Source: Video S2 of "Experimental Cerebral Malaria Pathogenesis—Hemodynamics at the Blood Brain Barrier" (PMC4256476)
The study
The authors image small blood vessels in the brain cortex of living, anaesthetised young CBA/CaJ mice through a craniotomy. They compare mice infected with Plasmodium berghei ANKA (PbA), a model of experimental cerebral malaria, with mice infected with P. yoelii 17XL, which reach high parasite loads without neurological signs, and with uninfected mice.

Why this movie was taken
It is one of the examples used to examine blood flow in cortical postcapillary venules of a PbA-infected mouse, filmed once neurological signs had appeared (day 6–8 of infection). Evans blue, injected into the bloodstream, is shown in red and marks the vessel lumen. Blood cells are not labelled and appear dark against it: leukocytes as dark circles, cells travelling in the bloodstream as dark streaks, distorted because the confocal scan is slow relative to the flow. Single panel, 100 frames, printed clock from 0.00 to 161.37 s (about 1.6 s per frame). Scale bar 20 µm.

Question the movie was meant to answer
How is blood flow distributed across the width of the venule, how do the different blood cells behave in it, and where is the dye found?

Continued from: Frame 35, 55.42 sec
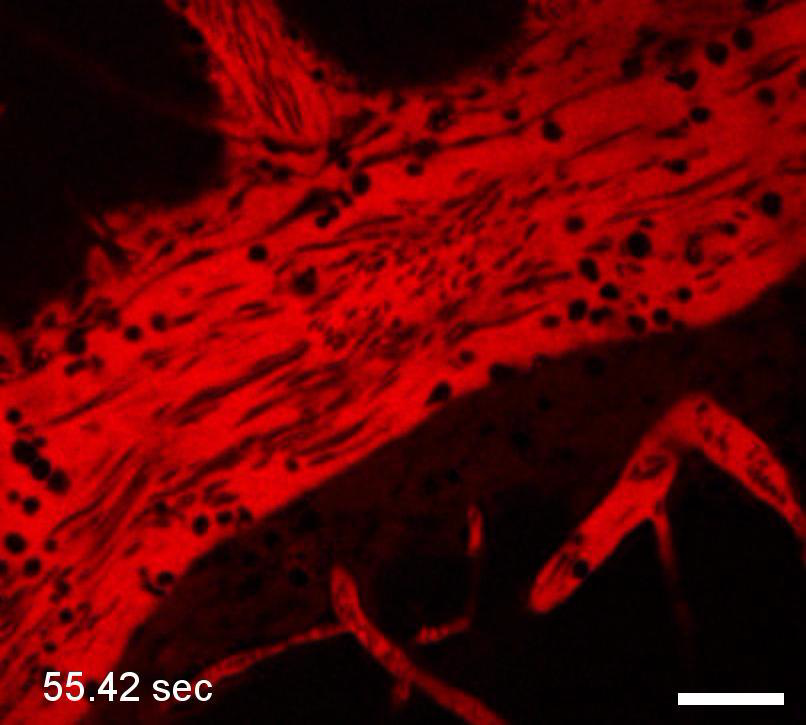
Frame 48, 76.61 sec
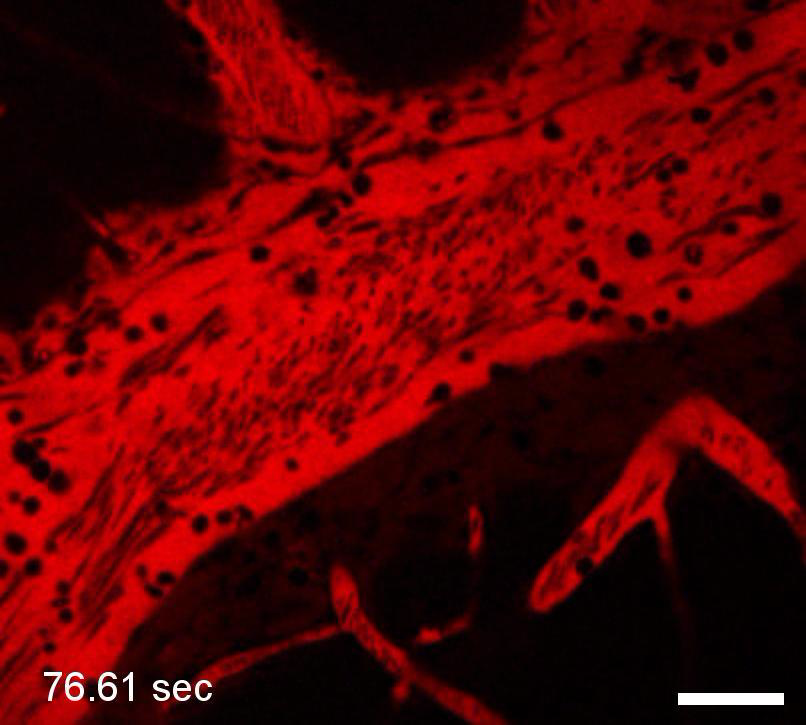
The venule's core has probably sped up, while most arrested leukocytes hold against the flow. Long streaks still dominate until about 62 s; broken profiles then spread through the middle and lower core at 65 s, partly give way to streaks at 67–68 s, and fill much of the core by 73–77 s. Many are only 2–3 µm long, smaller than a mouse red cell of about 6 µm, so they are unlikely to be slowed cells seen at their true shape. A cell moving with the scan is stretched, most of all as its speed nears the scan's [PMC6610068]; cells that outrun the scan should shorten again, as these do. The side branch's streaks also begin to break up.

The rolling cell along the upper wall goes on in short steps and pauses, covering about 17 µm between 50.5 and 65 s, just over 1 µm/s, and then is lost, probably released or out of focus. Other leukocytes change shape without leaving. On the lower wall, one of the trio slowly extends an arm and one of the pair near the lower end stretches into a curve. Near the upper wall at the downstream end, an elongated cell pivots and spreads. All three fit adherent cells that are spreading or crawling.

Passing cells clear from the lower wall, leaving a nearly cell-free plasma sleeve about 5 µm wide in which the small round cell stays isolated, so it is probably attached. The perivascular band is neither brighter nor wider.

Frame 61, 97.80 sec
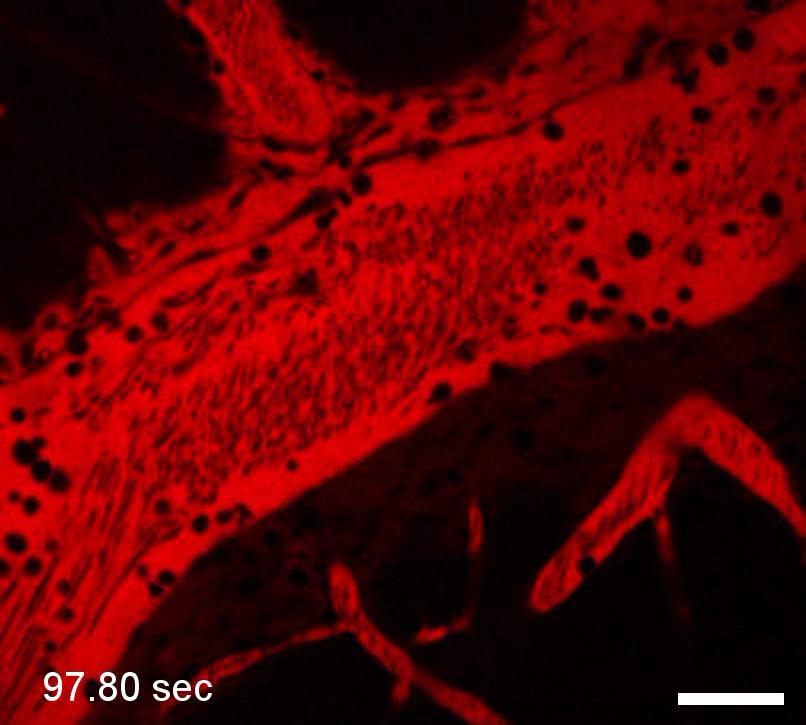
The fast core of the venule widens and becomes more uniform, probably because blood speed keeps rising. Long streaks still run between the mottled cell and the upper wall at 77–80 s; by 91–98 s finer, densely packed profiles fill most of the core, many lying across the flow axis. Since the scan distorts moving cells, this fits faster passage better than red cells truly turning sideways. Streaks in the side branch have lost much of their length too, so the change probably reaches beyond this venule. The venule's own width is steady, so upstream dilation or a pressure rise is more likely than widening here, though neither is visible. A slow shift of focal depth, suggested by a thin vessel's retreating tip, may add to the effect.

Some adherent leukocytes are mobile. In the forked vessel, one dark cell has crawled about 3 µm along the wall since 50 s, roughly 4 µm/min, while its partner has faded away. In the lower-wall pair, the stretched cell has pulled back into a compact round body. A round cell comes gradually into view beside the luminal cluster and another beside the side branch, more like cells entering the focal plane than sudden capture. Most other arrested cells, the mottled cell and the small cell in the sleeve hold despite probably higher shear.

The perivascular band neither brightens nor widens.

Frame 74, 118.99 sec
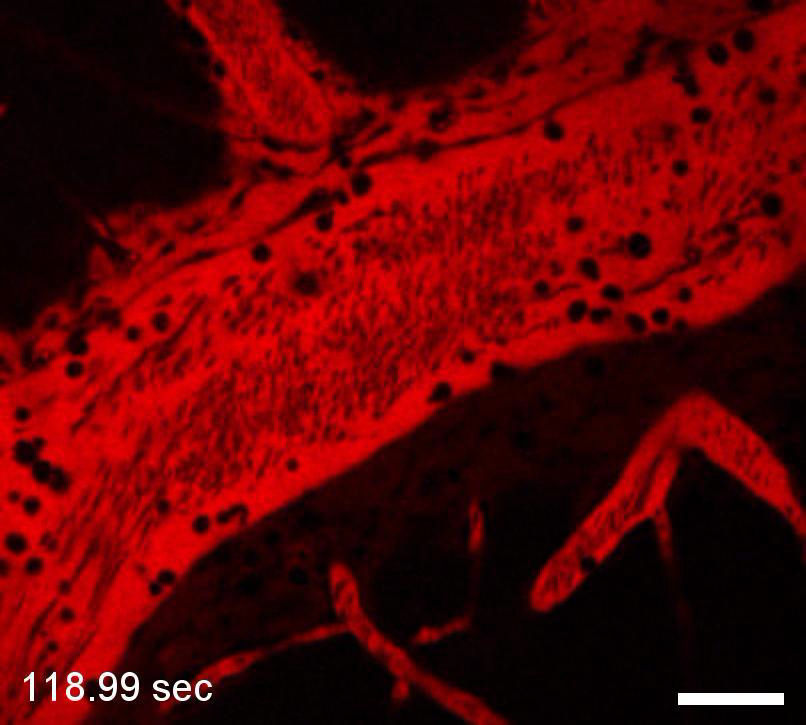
The venule's fast core flow has levelled off: short, densely packed profiles fill most of the core throughout these 21 s, with little further broadening. This supports a sustained change in flow rather than a brief pulse, though speed still cannot be measured. Longer streaks persist toward the upper margin and lower end, and thread between cells of the luminal cluster, where blood is probably slower.

Arrest is firm for most cells, but some are clearly not inert. In the lower-wall trio, the arm that has been lengthening since about 40 s joins its neighbour's outline to make a continuous hook by about 108 s. The neighbouring cell stays still and sharp, so a leukocyte is probably spreading or starting to crawl there. Near the lower end of the upper wall, a round cell begins to edge along the wall in the direction of flow. At the downstream end, the elongated cell near the upper wall becomes lobed. The mottled upper-core cell now looks rounder and more compact, consistent with a leukocyte attached out of plane.

A clump passes the small round cell in the plasma sleeve at about 116 s and is gone by 119 s; the small cell holds. The perivascular band does not brighten, so faster flow brings no visible new leakage.

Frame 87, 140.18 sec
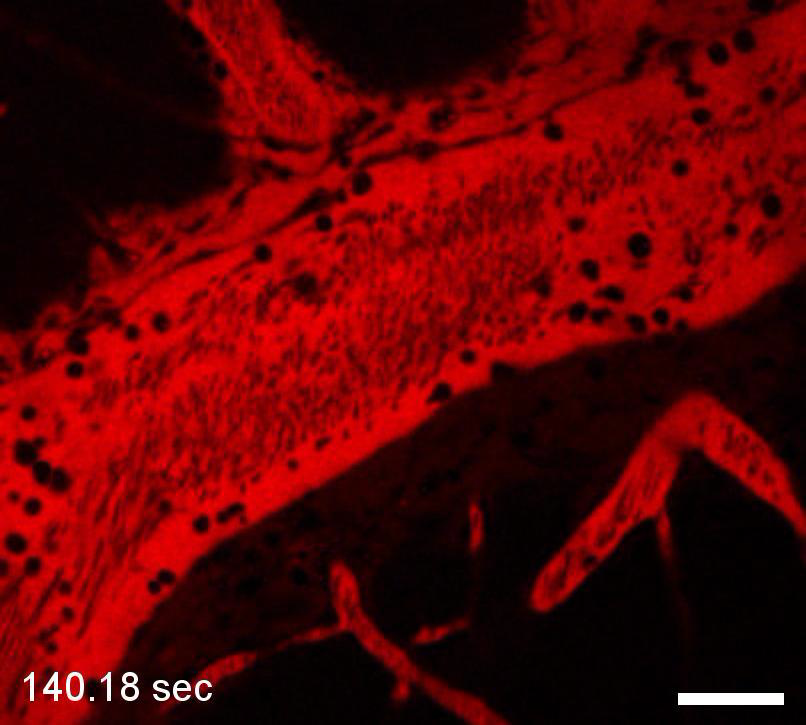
The venule keeps its fast core without a further clear change, so the raised flow has held for about a minute. Fine, packed profiles still fill the core, while streaks persist at the lower end, where blood is probably slower. Near the luminal cluster, long streaks come and go, and a wavy bundle at about 134 s is gone by 137 s, suggesting that red cells weave around the attached cells.

By 140 s, a row of small profiles edges into the lower plasma sleeve downstream of the small round cell, which still holds. These are probably passing red cells.

Nearly all leukocytes stay arrested, but one is crawling. The round cell near the lower end of the upper wall moves steadily along it at about 2–3 µm/min, the same cell in every scan, while its neighbours stay put; that is over a hundred times slower than the blood and fits integrin-based migration on the endothelium. The lower-wall hook keeps its place but looks flatter at 140 s. The remaining dark cell in the forked vessel has nearly faded after its crawl, so it has probably left the focal plane or detached. The perivascular band neither brightens nor widens.

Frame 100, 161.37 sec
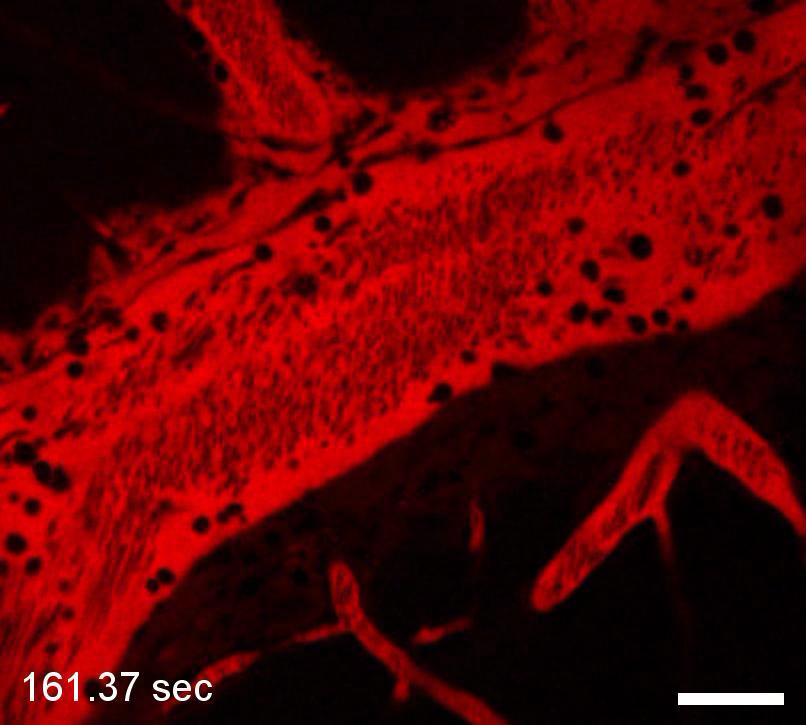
The venule ends the recording with its fast, perfused core and adherent margin both intact. Short, packed profiles reach further into the lower end, where mostly longer streaks ran at 140 s, so faster flow has probably spread there, though streak length gives no true speed. Red cells thread past the luminal cluster at about 150–155 s, then largely clear, leaving the same attached cells exposed.

Most leukocytes have now held for 161 s, as firm integrin-mediated arrest would predict, and most of them lie within about 1 µm of where they began. A few have not. The crawling cell near the lower end of the upper wall has come to rest about 3 µm from its start. The elongated cell near the upper wall at the downstream end has resolved into two rounded bodies, either two cells that separated or one lobed cell cut by the focal plane. The lower-wall hook regains its curve, so its flattening at 140 s was not progressive. The crawling cell in the forked vessel is gone from view. The small round cell stays in the plasma sleeve as the row of profiles beside it clears. A small cell beside the lower-wall trio is replaced by a short streak in the last frame; it may be masked or detached.

The perivascular cells hold still, and the dye around them is no brighter than at the start. If the dye there leaked, it probably did so before filming; adherent leukocytes narrow the flow path here without blocking it.

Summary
The venule carries fast blood along its axis while leukocytes stay anchored at its inflamed wall. From 0 to about 60 s, elongated red-cell profiles dominate the core and are replaced from scan to scan, with dense packets and plasma gaps alternating within seconds (for example 31–36 s). From about 65–77 s, short, packed profiles spread through the core and come to lie across the flow axis; the side branch's streaks break up too. Flow has probably accelerated, but the slow scan cannot measure speed. The venule's width stays constant. A nearly cell-free plasma sleeve, about 5 µm wide, is clear along the lower wall from 76 s.

Most wall leukocytes hold for 161 s, probably through integrins; in this disease, blocking LFA-1, a receptor for ICAM-1, inhibits arrest [PMC3486917]. A few move: one rolls about 17 µm at just over 1 µm/s, one crawls about 3 µm along the upper wall, another crawls in the forked vessel, and several change shape. Red cells crowd around the arrested cells temporarily and then clear, so these leukocytes narrow the path without blocking it. Dye and motionless dark cells also lie outside the walls and show no brightening, so leakage probably preceded filming, although out-of-focus light may contribute.

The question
The movie answers partly. Blood is layered: red cells travel mainly in a fast core, while slower blood, plasma and arrested leukocytes occupy the margins, most clearly at 76.61 and 161.37 s. Comparing 0.00, 30.97 and 45.64 s separates stationary leukocytes from passing red cells. Adherent cells that appear inside the lumen are probably attached above or below the focal plane. The rolling cell suggests that blood drains from the lower end toward the luminal cluster.

Evans blue fills the lumen and is also present outside it from the first frame: a rim about 10 µm wide along the upper wall and around the branch, at roughly 60% of the lumen's brightness, and a dimmer band outside the lower wall. Both are probably perivascular space, which suggests a compromised barrier without showing when it leaked; the tissue beyond stays dark. The study's example venules from uninfected and P. yoelii-infected mice show neither such a rim nor a crowded margin. Actual blood velocities, cell identities and how typical this difference is cannot be judged from single vessels.

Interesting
1. The core's sustained change after about 65 s could reflect upstream dilation or rising pressure, with arrest surviving higher shear. I am moderately confident that flow changed, since the side branch changed too, but not why; a slight focal shift may add to it. Fast line scans of labelled red cells, with arteriolar diameter and blood pressure recorded, would test it.

2. One round cell near the lower end of the upper wall crawls about 3 µm, mostly between 110 and 150 s at 2–3 µm/min, while its neighbours barely shift. It is the same cell in every scan, so I am fairly confident that it crawls, but not of its type. Longer three-dimensional tracking of labelled leukocytes, with LFA-1 or Mac-1 blockade, would show how.

3. A cell profile about 2.4 µm wide stays in the lower plasma sleeve throughout, despite repeated crowding. I am confident it is attached, but not of its identity: it could be a platelet, a red cell or a leukocyte's edge. Anti-CD41 labelling, fluorescent parasites and a z-stack could distinguish these.

